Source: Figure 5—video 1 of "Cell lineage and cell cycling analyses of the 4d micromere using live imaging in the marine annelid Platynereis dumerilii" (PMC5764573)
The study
The authors inject mRNAs for fluorescent reporters into embryos of this marine worm, mount them in agarose and film them by confocal microscopy to follow the descendants of one early cell, the 4d micromere, and their cell cycles.

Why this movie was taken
It is Sample B, an additional embryo used to check lineage tracing made in another individual. mRNA was injected into the D quadrant at the four-cell stage, so only its descendants are labelled; the rest is unlabelled. HistoneH2A-mCherry (red) marks nuclei and chromosomes. mVenus-Cdt1(aa1-147), a nuclear cell cycle reporter low in late S and early G2, and EGFP-caax, on cell membranes, share the green channel. Nuclei with both look yellow to orange. One panel, 3D projections of confocal stacks (60–70 µm deep, about the near half of the embryo), with what looks like a grey transmitted-light image. The caption states every 12 min for 13 h. No clock or scale bar is visible in the frames seen; embryos are about 160 µm across.

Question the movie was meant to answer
How do the labelled cells divide, cycle and move, and where do their descendants end up?

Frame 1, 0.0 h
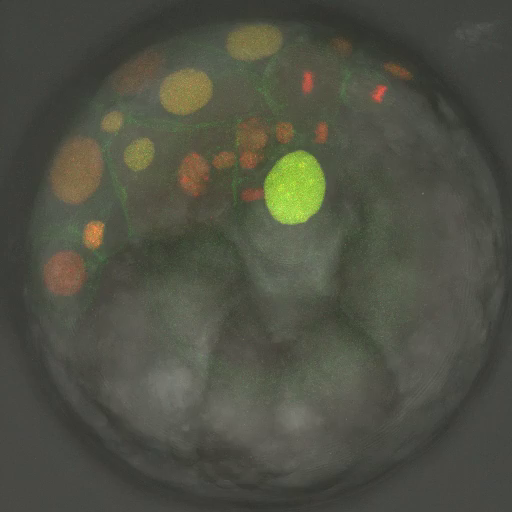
This is a spirally cleaving annelid embryo in which unequal divisions have set small, active micromeres against large, yolk-rich macromeres. In Platynereis the D quadrant builds much of the trunk: 2d descendants give trunk ectoderm, while 4d divides into left and right mesodermal stem cells that bud off smaller daughters, the earliest being putative germline precursors. The H2A and Cdt1 reporters let each labelled cell be followed through its divisions, asking whether lineage and cycling match those traced in another embryo.

Cleavage is already well advanced, and the D-quadrant clone caps one side of the embryo, while the bulky unlabelled lobes in transmitted light are probably the other macromeres. The labelled cells are out of step with one another. Two have chromosomes compacted into tight bars, consistent with metaphase plates seen edge-on, whereas most others are in interphase. Several large, rounded nuclei, probably in 2d-derived ectoderm, carry moderate Cdt1. Toward the macromeres lie two small, irregular nuclei among tiny ones, all showing mostly H2A; an uneven outline fits nuclei re-forming after mitosis better than S phase. Beside them one huge nucleus is loaded with Cdt1, so its cell is in G1 or late G2. The arrangement matches an annotated embryo of this series at about 8 h after fertilization, where the huge nucleus is macromere 4D, its neighbours the two mesodermal stem cells, and the tiny ones germline precursors.

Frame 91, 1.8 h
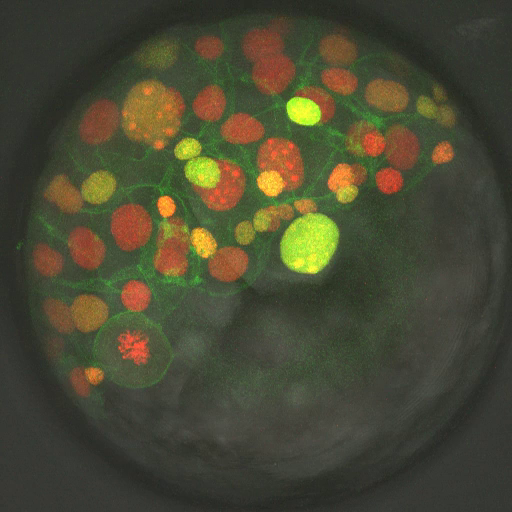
The clone is dividing rapidly and unequally: visible labelled nuclei more than double, and the daughters extend farther around the yolky macromeres. Two cells beside the huge Cdt1-loaded nucleus behave like the left and right mesodermal stem cells from 4d. They divide almost in step, each passing through mitosis about three times, at roughly 0.4, 0.8–1.0 and 1.4 h, so a full cycle takes only about 25–35 minutes. A large nucleus with bright H2A foci re-forms each time. One of them visibly leaves a small nucleus toward the macromeres after the first two, the second bud the larger, as expected of a stem cell budding off successive daughters.

The tiny nuclei between them stay small without visibly dividing, and those nearest the huge nucleus roughly double their Cdt1 relative to H2A, consistent with lingering in G1 or arresting. In this species the putative germline precursors form by about 7.5 h after fertilization and then stop incorporating EdU (PMC3348064), which fits. The huge 4D nucleus stays intact and Cdt1-rich, so its cycle is far slower than theirs; a long G1 and a late G2 both remain possible. Elsewhere, a rounded cell at the clone's edge has condensed chromosomes and diffuse reporter, so its nuclear envelope has broken down.

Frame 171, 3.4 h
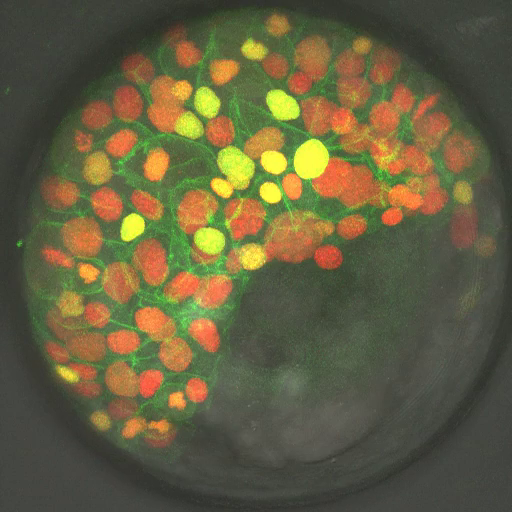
Macromere 4D, the largest labelled cell, divides. By 2.0 h its Cdt1-rich nucleus has broken down into condensed chromosomes with the reporter spread through the cell, so its high Cdt1 was probably late G2. A lobed nucleus re-forms at 2.2 h, and by 2.4 h two Cdt1-poor nuclei lie there: a pale one that swells to about 20 µm, as if entering S phase, and a compact, H2A-bright one about 10 µm wide that ends up alone on the yolk just ahead of the clone's edge. They are probably sisters of an unequal division; the same pair appears after 4D divides in another embryo of this series. A Cdt1-rich cell at the yolk border also becomes two rounded cells with condensed chromosomes and diffuse reporter, probably daughters finishing division.

The two presumed mesodermal stem cells enter mitosis almost together at 2.2 h, about 48 minutes after their last, so their cycle is lengthening. They then re-form nuclei, and further divisions follow beside them within an hour, though crowding obscures which cells are their descendants. Several neighbours instead keep bright Cdt1 nuclei without visibly dividing, consistent with a prolonged G1 or arrest.

Meanwhile the clone roughly doubles its visible nuclei, most of them smaller, and extends over the yolky macromeres, probably by proliferation and epiboly.

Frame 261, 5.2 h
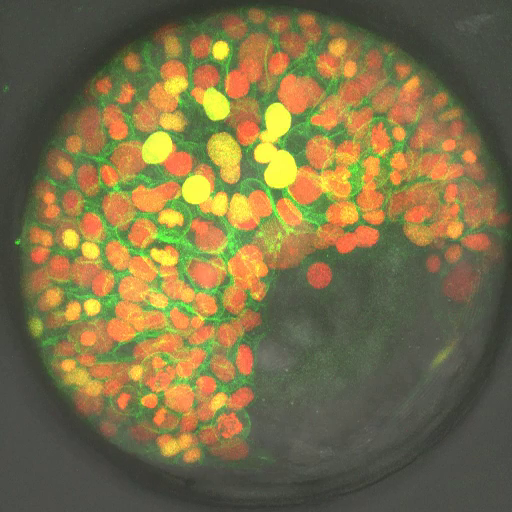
The clone is separating into cells that keep cycling and a small set that appears to have left the cycle. Several large nuclei in the middle of the clone stay intact throughout while most gain Cdt1, although neighbours round up, condense chromosomes and divide around them. Such long retention fits prolonged G1 or arrest, probably early differentiation, better than late G2, though their descent cannot be read from this view.

Elsewhere, asynchronous divisions greatly increase the number of nuclei and make most of them smaller, as expected when cells divide with little growth between. Both arms of the clone become densely packed. The arm with more room beside the yolk moves its margin inward, consistent with continuing epiboly, and the opposite arm fills with small cells, possibly including mesodermal progeny now too crowded to trace. On that arm's far flank, a large pale cell resting on the yolk enters mitosis at 4.0 h and again at 5.0 h.

The large Cdt1-poor nucleus from the 4D division and its presumed compact sister both stay intact, so their cycle is slower. Above them, neighbouring cells have straight, closely apposed EGFP-caax borders, perhaps from crowding or early internalisation.

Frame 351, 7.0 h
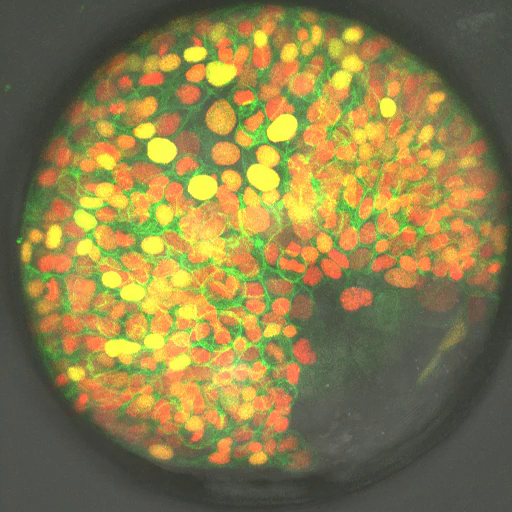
The clone keeps splitting into resting and cycling populations while its edge spreads. Most of the large Cdt1-rich nuclei in its middle stay intact through another 1.8 h, far longer than their neighbours' cycles, which strengthens the case for prolonged G1 or arrest. They now ring a sparsely labelled patch; an annotated embryo of this series marks the matching patch as the posterior end, the future anus. The lobed nucleus among them resolves into two intact nuclei with no condensed chromosomes, so it was two overlapping cells, not a division. More nuclei along the outer flank now hold bright Cdt1, so further cells are probably slowing their cycle.

Elsewhere division continues: the large pale cell on the far flank divides again at 5.8 h and pale nuclei re-form, and by 7.0 h parallel chromosome bars near the notch mark an anaphase or telophase. Both arms advance over the unlabelled yolk and fill the notch, consistent with epiboly driven partly by proliferation.

The large pale nucleus left by 4D vanishes between 5.4 and 5.6 h, and smaller, fainter bodies lie in its place. So sudden a loss suggests breakdown and division more than gradual covering, though no chromosomes are resolved. Its compact sister is overtaken by the edge, and from about 6.4 h another H2A-rich nucleus moves out alone over the yolk.

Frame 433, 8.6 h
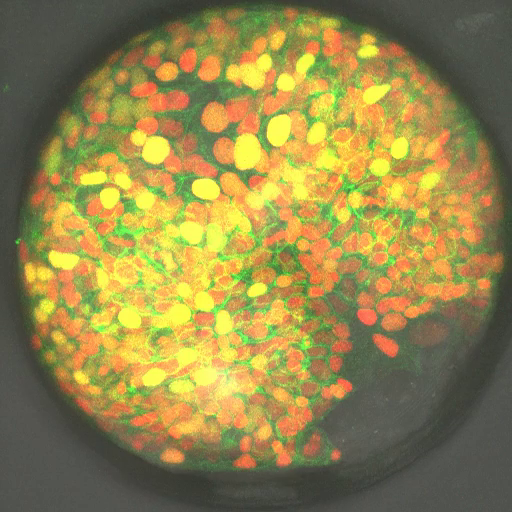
The clone's two arms are closing over the yolk. The cells filling the notch are small and H2A-rich with little Cdt1, consistent with active cycling. The chromosome bars seen there at 7.0 h give way to more small nuclei, so division probably supplies cells to this edge while epiboly carries it forward.

Ahead of the edge, the Cdt1-poor nucleus that left it earlier is displaced another 15–20 µm over the yolk. It bends and elongates without an obvious division, suggesting a migrating or squeezed cell, or cytoplasm pushed through a yolky macromere. Beside it, the large pale flank nucleus becomes a thin chromosome bar at 7.2 h, then re-forms by 7.4 h and swells. This large yolk-associated cell is therefore still cycling, 1.4 h after its previous mitosis. Its line was already a separate nucleus while the presumed 4D nucleus was still in view, so it is not the lost 4D nucleus; its parentage within the D quadrant is unknown.

At least four large central Cdt1-rich nuclei persist, and more bright ones appear in the fuller arm, so exit from rapid cycling is probably spreading, although shifting depth and accumulating reporter could contribute.

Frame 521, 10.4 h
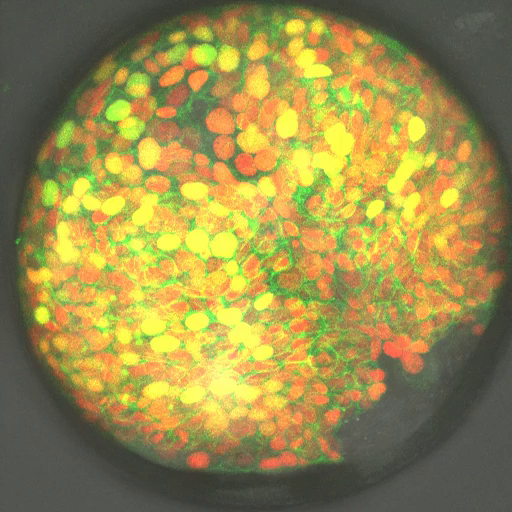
The clone's two arms meet over the yolk: small, H2A-rich cells close most of the notch by 10.1–10.4 h, and the edge catches up with the isolated nucleus that lay ahead of it. In an annotated embryo of this series the matching arms converge on the ventral midline. The isolated nucleus changes from elongated to rounder and ends in a compact group with its neighbours, without obvious division. Behind it, EGFP-caax outlines lengthen toward the closing gap, perhaps because epiboly stretches the cells or they intercalate.

The large yolk-associated flank cell divides again. Its pale nucleus becomes a metaphase-like bar at 8.8 h, about 1.6 h after the previous one, and two faint nuclei follow by 9.2 h before fading from view, probably beneath other tissue.

Of the large central nuclei around the posterior patch, at least two dim in Cdt1 without nuclear breakdown. The fall is gradual, over hours, whereas in the fast cycles the reporter must fall within minutes as S phase proceeds. It may therefore reflect reporter turnover as injected mRNA runs down in arrested cells, although slow re-entry into S phase is possible. Meanwhile, several large nuclei on the outer flank gain Cdt1 strongly, probably entering long G1 or late G2.

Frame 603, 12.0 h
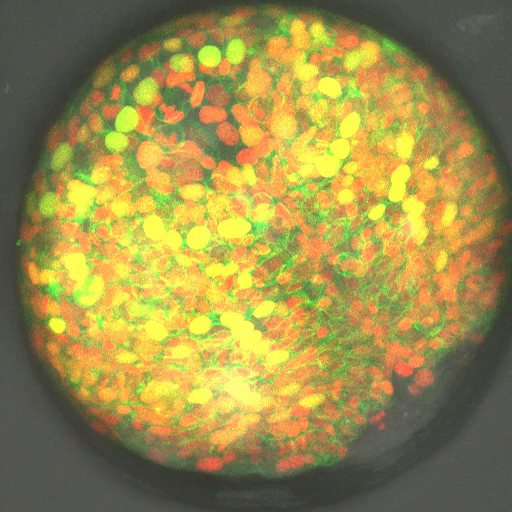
The clone is probably slowing from rapid cleavage to longer, more varied cell cycles as its edge keeps covering yolk. On the outer flank, a pair of Cdt1-rich nuclei comes together, then stays intact and bright to 12.0 h. At least three large central ones also persist, shifting only slightly. Retention this long makes prolonged G1 or arrest likelier than late G2, the alternative I left open for the flank cells.

Other cells remain active. Within the sparsely labelled posterior patch, a cell with a large pale, Cdt1-poor nucleus divides: the nucleus is intact at 11.8 h, and at 12.0 h a cleared cell is flanked by two small, jagged chromosome masses, consistent with anaphase or telophase. One mass overlaps a flat nucleus that had stayed smooth, so that nucleus merely looks jagged. The cells around the future anus are therefore not all arrested. Larger Cdt1-poor nuclei nearby change from round to oval without dividing, consistent with slow S or early G2 in cells being reshaped.

The margin gains roughly 5 µm in projection, carrying the compact H2A-rich group with it. Behind it, EGFP-caax outlines stay elongated toward the edge, consistent with epibolic stretching or intercalation. Tiny H2A bodies at the margin could be condensed chromosomes or fragments of a dying cell.

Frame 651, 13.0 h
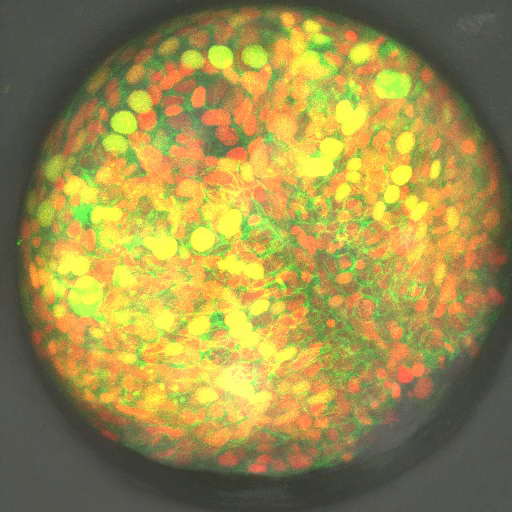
The clone ends the recording with mixed cell cycles. At its lower edge, a cell completes a mitosis: an H2A-rich, Cdt1-poor nucleus becomes a chromosome bar at 12.4 h and separates into two chromosome groups by 12.6 h, with a new EGFP-caax boundary between them, and daughter nuclei re-form by 12.8 h. In the posterior patch, the division caught at 12.0 h ends in two pale nuclei by 12.2 h, which then swell. Mitosis itself therefore remains fast; the slowing is probably in interphase. At least three large central nuclei and several on the flank keep bright Cdt1, favouring prolonged G1 or arrest, while the older ring around the posterior patch fades gradually.

A flank cell about 11 µm across shows diffuse reporter around a brighter central band. This resembles metaphase, but it stays so for about an hour against roughly 12–24 minutes for other mitoses, so mitotic delay or a differentiating, perhaps glandular, cell is likelier. A similar large body appears on the opposite flank. Compact, dense patches of EGFP-caax also build up on the more fully labelled flank, perhaps chaetal sacs, which are annotated at comparable positions in another embryo of this series. The margin's tiny H2A bodies fade without resolving into nuclei, leaning toward fragments, though burial is possible.

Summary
The labelled D-quadrant clone builds tissue by combining proliferation, cell-cycle diversification and epiboly. At 0 h it is a small cap of unequal, out-of-step cells. By 1.8 h two presumed mesodermal stem cells have each divided about three times, almost in step and only 25–35 minutes apart, one visibly leaving small daughters; their next mitosis, at 2.2 h, comes after about 48 minutes. Macromere 4D divides at 2.0 h, so its high Cdt1 was probably late G2, and probably leaves unequal products: a large pale nucleus and a compact one. By 3.4 h the clone contains many more, mostly smaller nuclei, as expected when division outpaces growth.

From about 5 h, large Cdt1-rich nuclei persist for hours while neighbours divide, suggesting prolonged G1 or arrest. Several come to ring a sparsely labelled patch, probably the future anus, and some then lose Cdt1 gradually over hours without mitosis, which could be fading reporter or slow S-phase re-entry. The clone's arms advance over the unlabelled yolk, largely close the notch by 10.4 h, and leave only a small exposed area by 13.0 h. EGFP-caax outlines lengthen toward the closing gap, probably through stretching or intercalation. Mitoses at 12.0 h in the posterior patch and at 12.4–12.6 h at the lower edge show that division continues.

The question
This movie answers partly. It clearly shows asynchronous division and spreading over yolk (0, 3.4, 7.0 and 10.4 h), and increasingly unlike cycle states (7.0–13.0 h). It supports early 4d behaviour: repeated, lengthening cycles in two presumed stem cells by 2.2 h, beside tiny nuclei, some gaining Cdt1, placed like the annotated germline precursors of another embryo. Label covers the whole D quadrant, so 4d progeny are not distinguished from 2d-derived ectoderm, and from 3.4 h crowding breaks most tracks. The clone's overall spread is visible, but final positions of individual 4d descendants are not. Cdt1 level alone cannot separate G1, arrest and late G2, and depth and reporter supply affect its apparent brightness.

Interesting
A spaced arc of large, round nuclei with high Cdt1 relative to H2A lies beside the sparsely labelled posterior patch at 10.4 and 13.0 h. Trochoblasts of typical spiralians arrest division early (PMC5655816), and multiciliated prototroch cells keep the Cdt1 reporter in another movie of this series, so these may be ciliated-cell precursors. I am moderately sure they share a cycle state, but unsure of identity. EdU pulses with later acetylated-tubulin staining would test this.

At 13.0 h, large bodies with diffuse reporter lie on opposite flanks, one with a brighter central band that lasts about an hour, longer than any mitosis timed here. They could be paired gland precursors or delayed mitoses. Confidence is low; single optical sections, phospho-histone H3 and gland markers would decide.

A large yolk-associated cell line on the flank shows mitoses at 4.0, 5.0, 5.8, 7.2 and 8.8 h. If these belong to one line, its intervals are about 1.0, 0.8, 1.4 and 1.6 h, a cycle that lengthens during epiboly. It was present while the presumed 4D nucleus was still in view, so it is not that nucleus. The mitoses are fairly convincing, the parentage is not; photoconverting single D-quadrant cells and imaging deeper, faster stacks would test it.

